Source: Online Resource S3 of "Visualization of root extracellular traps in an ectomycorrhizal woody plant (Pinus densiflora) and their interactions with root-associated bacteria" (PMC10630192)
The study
The authors germinate surface-sterilised seeds of Japanese red pine under aseptic conditions and use microscopy and staining to describe the cells and secretions released from the primary root cap, then test how these interact with bacteria isolated from pine roots.

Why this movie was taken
It appears to belong to the basic description of root-associated, cap-derived cells (AC-DCs: root border cells and border-like cells) after separation from the root cap. Samples were examined soon after separation and after up to 28 days in sterile water at 25 ℃; which time point this is, is not certain. Single panel, apparently bright-field light microscopy. The cells look bluish at their edges; the stain, if any, is not stated for this movie (the study used crystal violet and, to mark dead cells, Evans blue). No bacteria are known to have been added. No clock, scale bar or frame interval is given.

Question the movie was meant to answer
What is the state of these cells after separation from the root, and does anything inside them change over time?

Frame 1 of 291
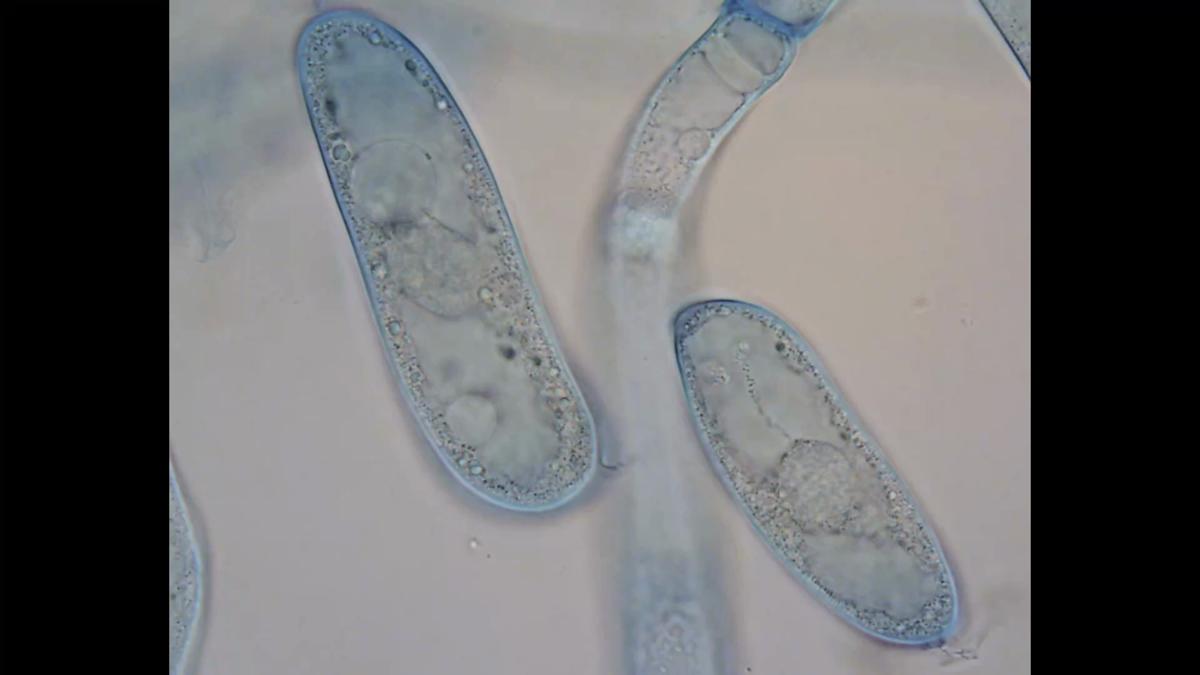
These are cells that a pine root cap has shed, probably border or border-like cells living on their own after the middle lamella joining them to their neighbours loosened. In other plants, such cells often stay alive for days and secrete mucilage, proteins and extracellular DNA that can trap microbes around the root tip. That work costs energy and needs an intact membrane and moving organelles, so the movie asks whether the interior is still active.

The two elongated cells facing us are structurally whole. Each wall is continuous, and the granule-packed cytoplasm lies against it with no plasmolytic gap, which suggests that turgor is maintained. Large clear vacuoles fill most of the volume. A rounded, granular body near the middle of each is probably the nucleus with its surrounding cytoplasm, and in the shorter cell a beaded transvacuolar strand runs to it, the kind of track along which actin and myosin normally carry organelles. The longer cell also holds smooth, clear spheres, perhaps smaller vacuoles or vacuolar inclusions. A narrower, curved cell nearby has its lumen divided into several compartments.

Dye seems confined mainly to the walls, consistent with living cells, though the stain is uncertain. Only motion in later frames can show whether the cytoplasm streams.

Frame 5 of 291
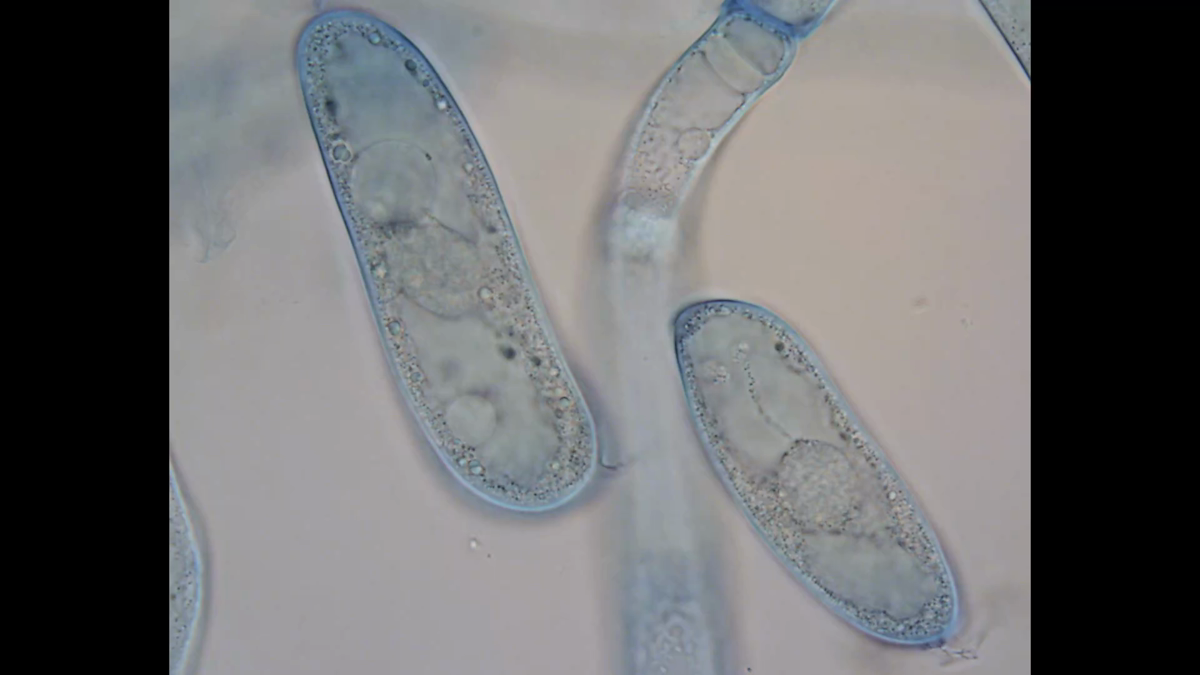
The cells hold their internal architecture over these five frames, with no clear streaming yet. In the longer cell, the presumed nucleus, the large clear sphere beside it and the strand next to them all keep their places. A small granule also stays put on the sphere's edge, so it is probably held at a membrane or in a thin film of cytoplasm rather than drifting free in vacuolar sap. In the shorter cell, the beaded strand still reaches the presumed nucleus. Fine granules in the peripheral cytoplasm differ slightly between frames, but I cannot separate transport from Brownian jitter or small focus changes.

This stillness does not mean the cells are dead: the frame interval is unknown, and actin-based transport may be too slow to show over so few frames. The cytoplasm still lines the walls with no sign of shrinkage, which fits intact cells but does not prove viability.

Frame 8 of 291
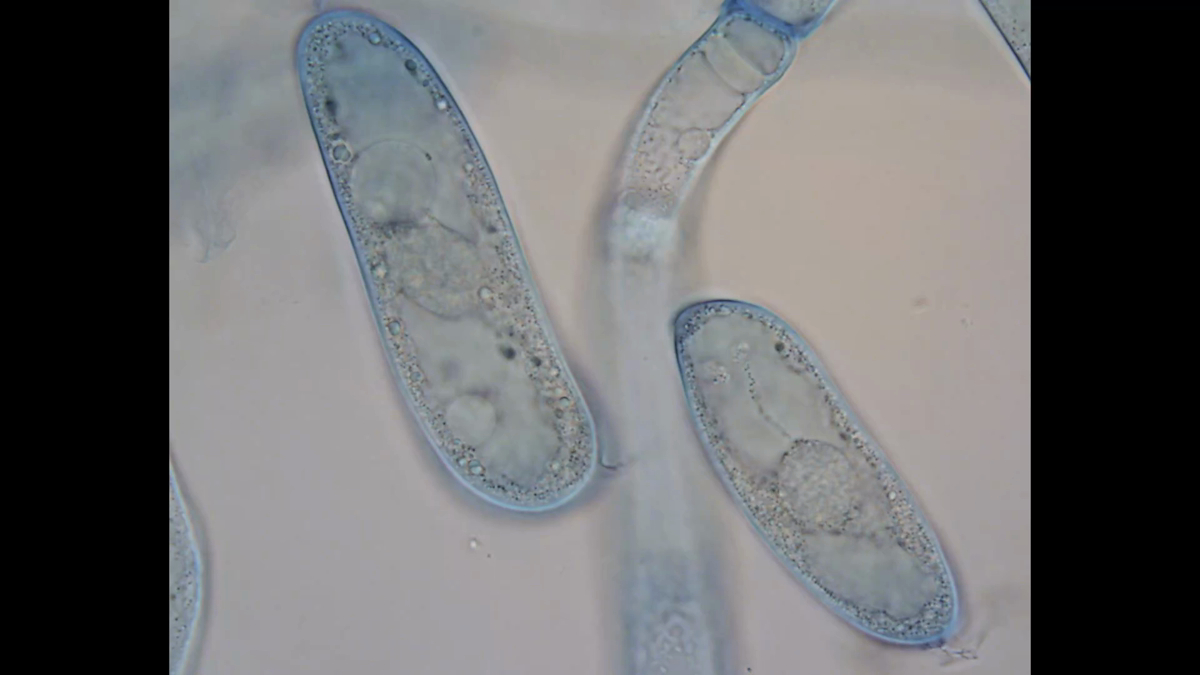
The shed cells still show no directed transport that I can resolve. In the shorter cell, the beaded strand keeps the same gently bent path from the presumed nucleus to a small granule cluster near the cell's blunt end. The second cluster beside it and the dark body in the peripheral cytoplasm also stay in place. The strand's beads look slightly rearranged, but no bead can be followed along it, so this could be short-range jitter or a slight focus difference as easily as the start of organelle transport.

The strand's steady course suggests that it is anchored at the nuclear end and within the surrounding cytoplasm, probably by the cytoskeleton, though a strand in a recently arrested cell could look the same. The longer cell's vacuole-like spheres and nuclear region are also unchanged. Over this short span, the cells keep their organisation, but their viability remains unsettled.

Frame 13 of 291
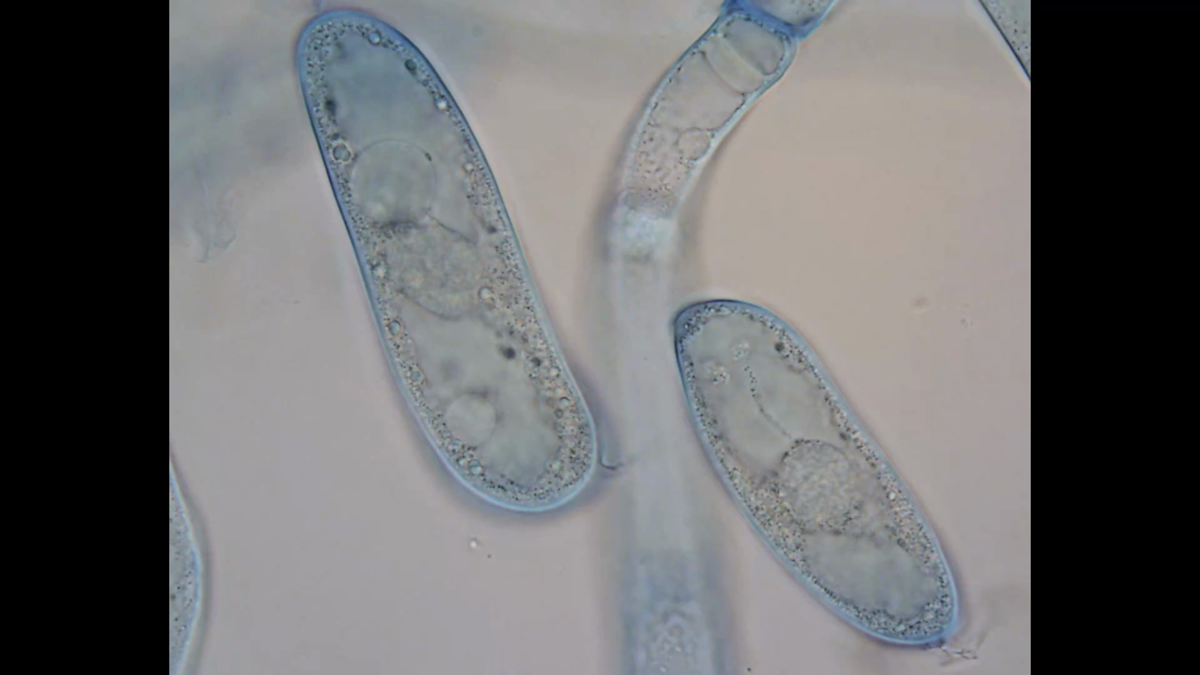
The shed cells keep their organisation, and still no organelle shows sustained transport. In the longer cell, the two dark bodies beside the lower vacuole and the small clear vesicles in the peripheral cytoplasm keep their order and spacing, as do the large sphere and the strand beside the presumed nucleus. The walls and the cells' surroundings also stay still, so any movement inside belongs to the cytoplasm and not to a drifting cell.

Only the finest granules change. Their jitter is confined to the wall-lining cytoplasm, the beaded strand and the granule clusters, with no common direction that I can see so far. That fits small particles jiggling in crowded cytoplasm while larger bodies are held by drag, membranes or the cytoskeleton. Such jitter can be purely thermal, so it is not evidence of life, although in other plant cells part of the wiggling of organelles appears to be driven by myosin (PMC13680970). In the shorter cell, the beaded strand still reaches the presumed nucleus. Rapid bulk streaming now seems unlikely at this sampling, though slow or intermittent transport remains possible.

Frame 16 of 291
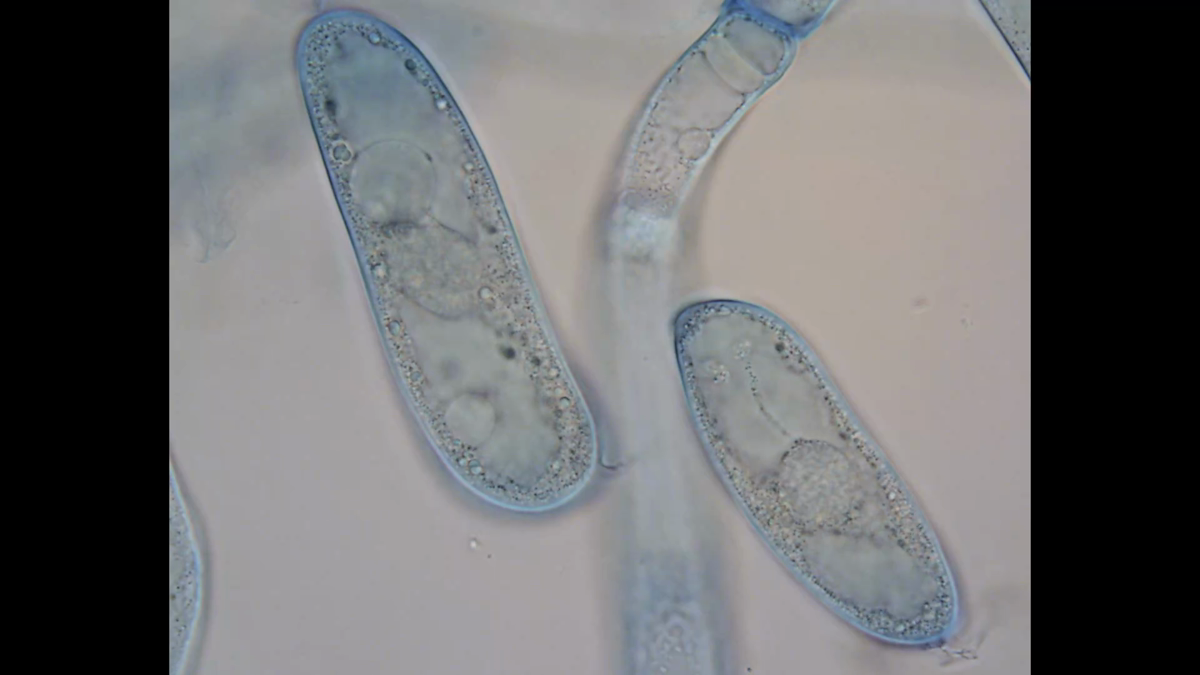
The shed cells did not visibly change over these three frames. In the longer cell, the small ringed vesicle pressed between the peripheral cytoplasm and the large clear sphere stays separate from it, with no sign of fusion. The granule on the sphere's rim also keeps its position, as do the strand beside the presumed nucleus and the dark bodies farther along. In the shorter cell, the beaded strand still runs to the presumed nucleus, and its beads and the nearby granule clusters show only the small, directionless differences already noted.

The sphere keeps its smooth, round outline, so its bounding membrane or interface is probably intact, and no swelling or collapse is visible. That argues against rapid breakdown of the interior during this interval, but it does not distinguish a quiet living cell from a recently arrested one.

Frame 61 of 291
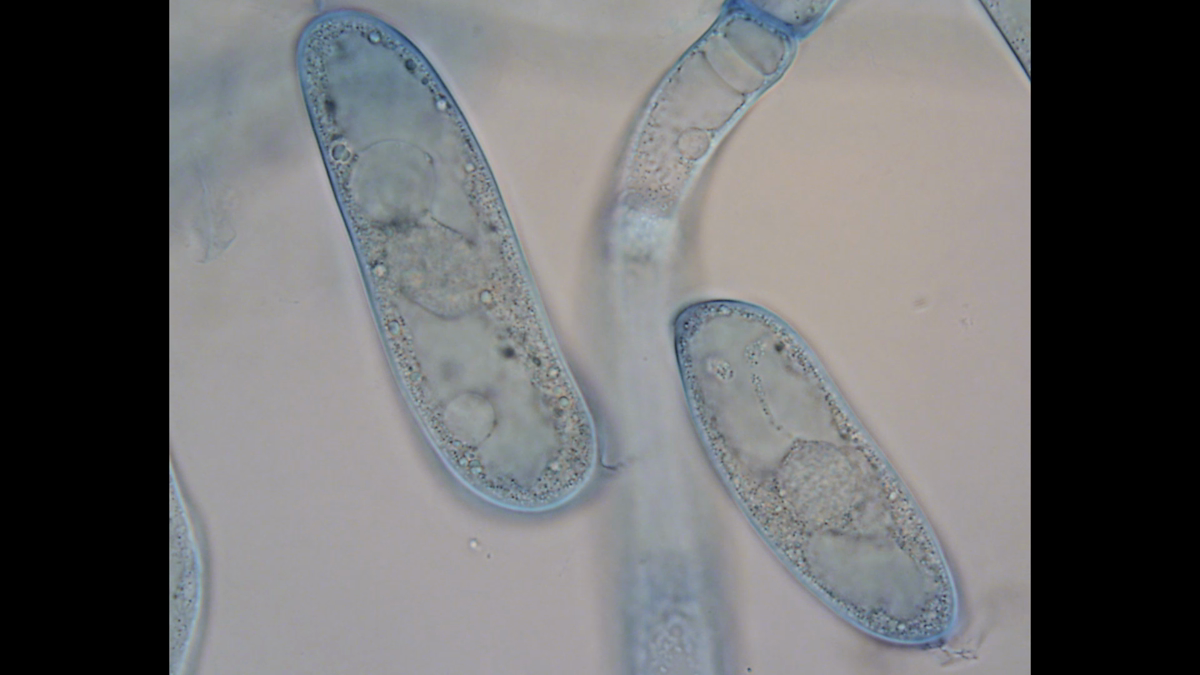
The shorter cell's interior has now rearranged, the first sign that its cytoplasmic strands are not fixed. The beaded strand has swung sideways, its bead spacing has changed, and the granule cluster at its far end has moved toward the dark peripheral body. The wall and that dark body stay in place, so this is not whole-cell drift. The body presumed to be the nucleus comes to a corner near the strand's attachment, as if the strand pulls on it.

The longer cell supplies the first granules that can be followed along a path. Early in this interval one dark granule leaves the side of a clear vesicle and moves up the inner edge of the wall-lining cytoplasm toward the presumed nucleus, before it fades out of focus. Another slides along the rim of the lower sphere and stops near where the sphere meets the cytoplasm, so at least some of that rim carries a mobile film. Most granules nearby only wander. Movement in one direction along the vacuole's edge fits myosin carrying cargo on actin, though slow flow of the cytosol could also drag them. Slow, local transport now seems more likely than complete arrest.

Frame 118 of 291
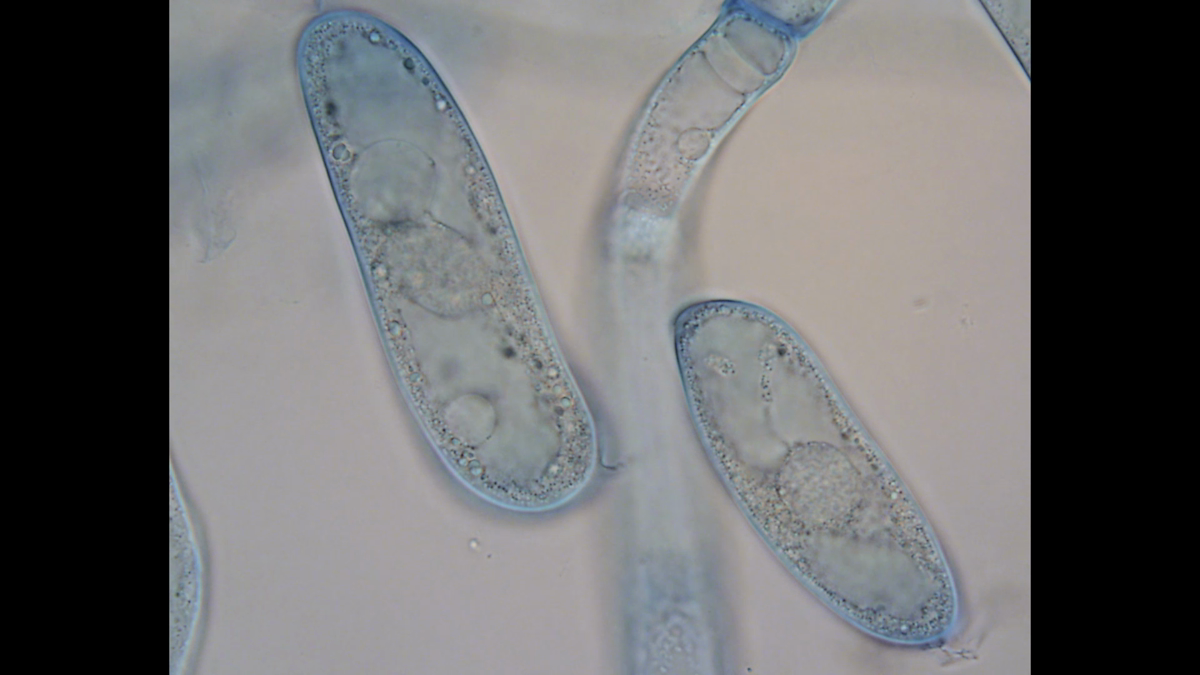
The shorter cell keeps remodelling the cytoplasm that crosses its vacuole. The far end of its beaded strand has continued toward the dark peripheral body and now lies almost beside it, having travelled roughly a twentieth of the cell's length since the start. The wall has not moved, and the dark body has shifted only slightly. The granules now crowd the half of the strand away from the presumed nucleus, in a widened stretch where they lie two abreast. The nuclear half is a thin thread that has become bare and blurred and flares where it joins the nuclear region. Tension that straightens the strand and lifts its nuclear half out of the focal plane could produce this.

In the longer cell, another dark granule follows the lane used earlier, along the inner edge of the cytoplasm from the clear vesicle toward the presumed nucleus. It covers a few hundredths of the cell's length in about 80 frames, far straighter than the jitter around it. Repeated travel the same way along one edge is better explained by transport on a fixed track, probably actin, than by diffusion. The granule on the large sphere's rim also creeps slowly along it. The large spheres hold their places, and neither cell shows plasmolysis or vacuolar collapse.

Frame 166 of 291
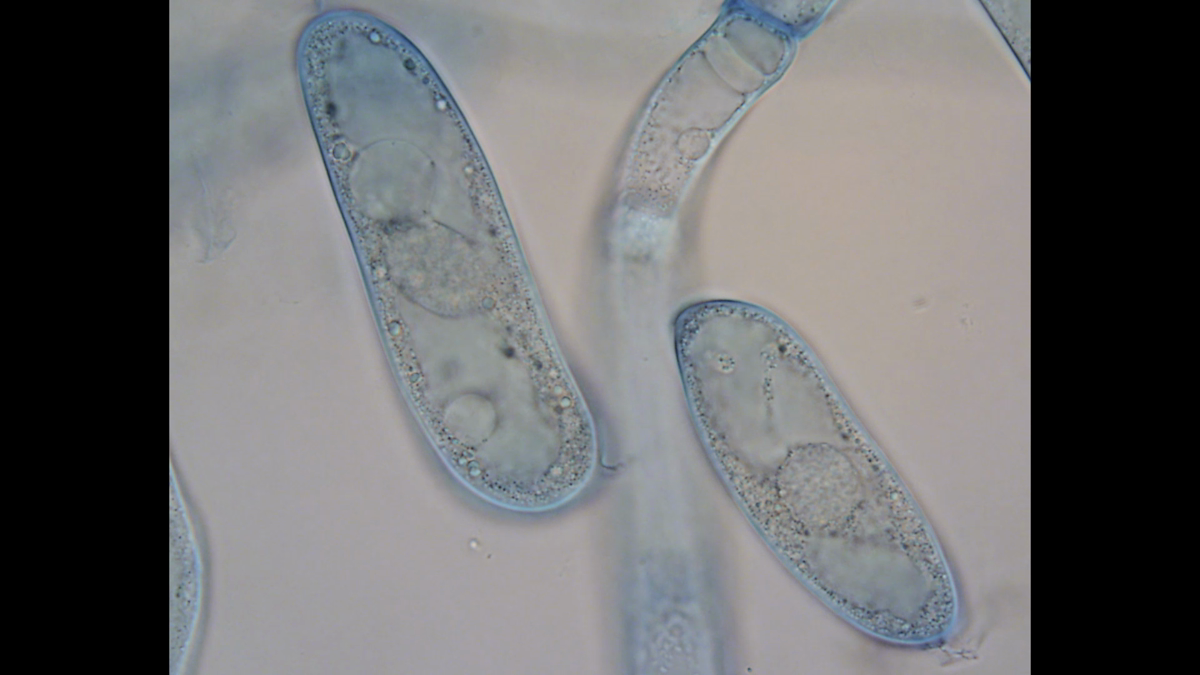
The shorter cell's strand has slowed without quite stopping. Its far end now stays beside the dark peripheral body, while its middle still edges the same way. The granules occupy the same far half of the strand as at frame 118. The thread between them and the presumed nucleus has become broader and fainter, and its junction with the nuclear region is no longer visible. Because the cell wall is as sharp as before, the nuclear half has probably tilted out of the focal plane and need not have broken. The detached cluster shows its granules gathered in a rounded end while a pale stalk behind it dims, so it may be another strand seen nearly end-on.

In the longer cell, granules drift slowly toward one end along the flank beside the presumed nucleus and, more weakly, the opposite way on the other flank. This bias is small beside their random wandering, so it is a slow, partial circulation and not vigorous streaming. The strand beside the presumed nucleus is a thin, straight line, perhaps under tension, and the large spheres keep their outlines. Directional movement inside intact compartments fits living cells, although the bias alone could also come from a passive flow.

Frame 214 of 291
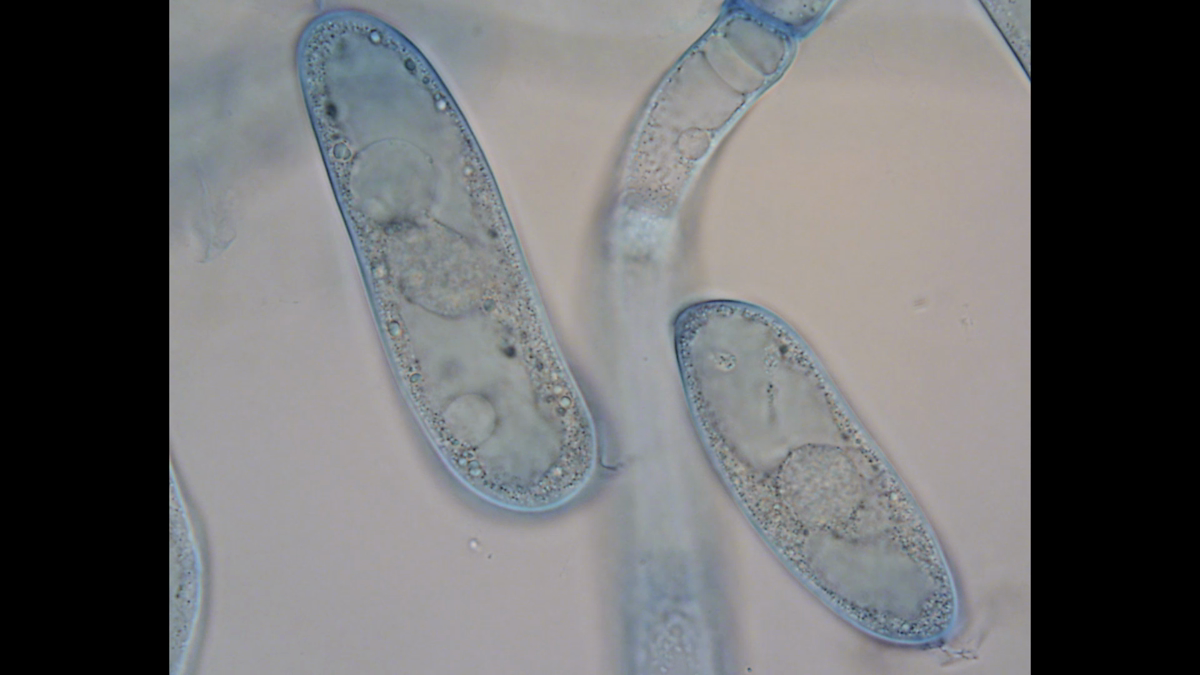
The shorter cell still reshapes the strand that crosses its vacuole, while its overall layout holds. The in-focus granules have drawn into a short file near the strand's middle, after passing through a compact clump. A paler, slightly out-of-focus cluster still sits at the strand's far end beside the dark peripheral body, with a narrow waist between the two groups. The strand is therefore bead-rich in two swellings and thin between them, a shape that membrane tension can give a cytoplasmic thread. Its nuclear half remains a blurred tail, probably out of focus. The presumed nucleus looks slightly angular again on its vacuole-facing side, so its outline probably varies with local tension or focus.

In the longer cell, the granule that had been creeping along the large sphere's rim faded from view at about frame 190, after moving about a third of the sphere's radius since the start, and a smaller pale one now shows on the same stretch of rim. The dot near the sphere's top, clear at about frames 166 to 208, has become pale. Granules thus move along this surface, and some also leave the focal plane. Along the flank beside the presumed nucleus, others continue their slow drift toward one end. Both cells keep their large compartments and wall-lining cytoplasm.

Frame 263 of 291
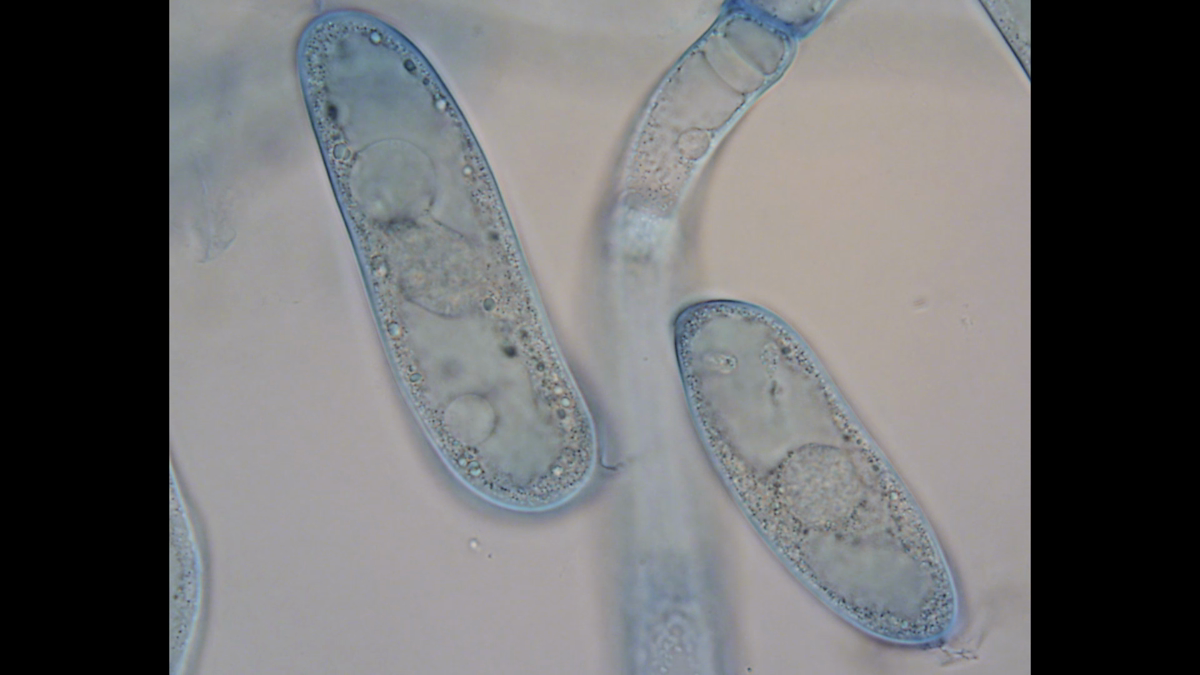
The shorter cell now shows granule transport beside its presumed nucleus. Dark granules move one after another down the flank between the nucleus and the wall-lining cytoplasm, all toward the same end of the cell, and one covers about a thirtieth of the cell's length in some 40 frames. In the longer cell, a granule again creeps up the inner edge of the cytoplasm toward its nucleus. Single-file travel in a constant direction along these lanes, next to granules that only jiggle, points to tracks, probably actin with myosin, though cytosol dragged along by other moving organelles could carry some of them.

The shorter cell's strand has changed less. Its middle granules form a compact, blurred clump, the paler cluster persists beside the dark peripheral body, and the thread toward the presumed nucleus is almost lost from focus. The detached cluster is drawn out again, with its granules at one end and a pale stalk reaching toward the wall-lining cytoplasm.

In the longer cell, the dark-rimmed vesicle beside the presumed nucleus is not an arrival. It has been there all along, first bright and now dark, and has slid only slightly, so it has mainly changed depth. Neither cell shows plasmolysis or collapse.

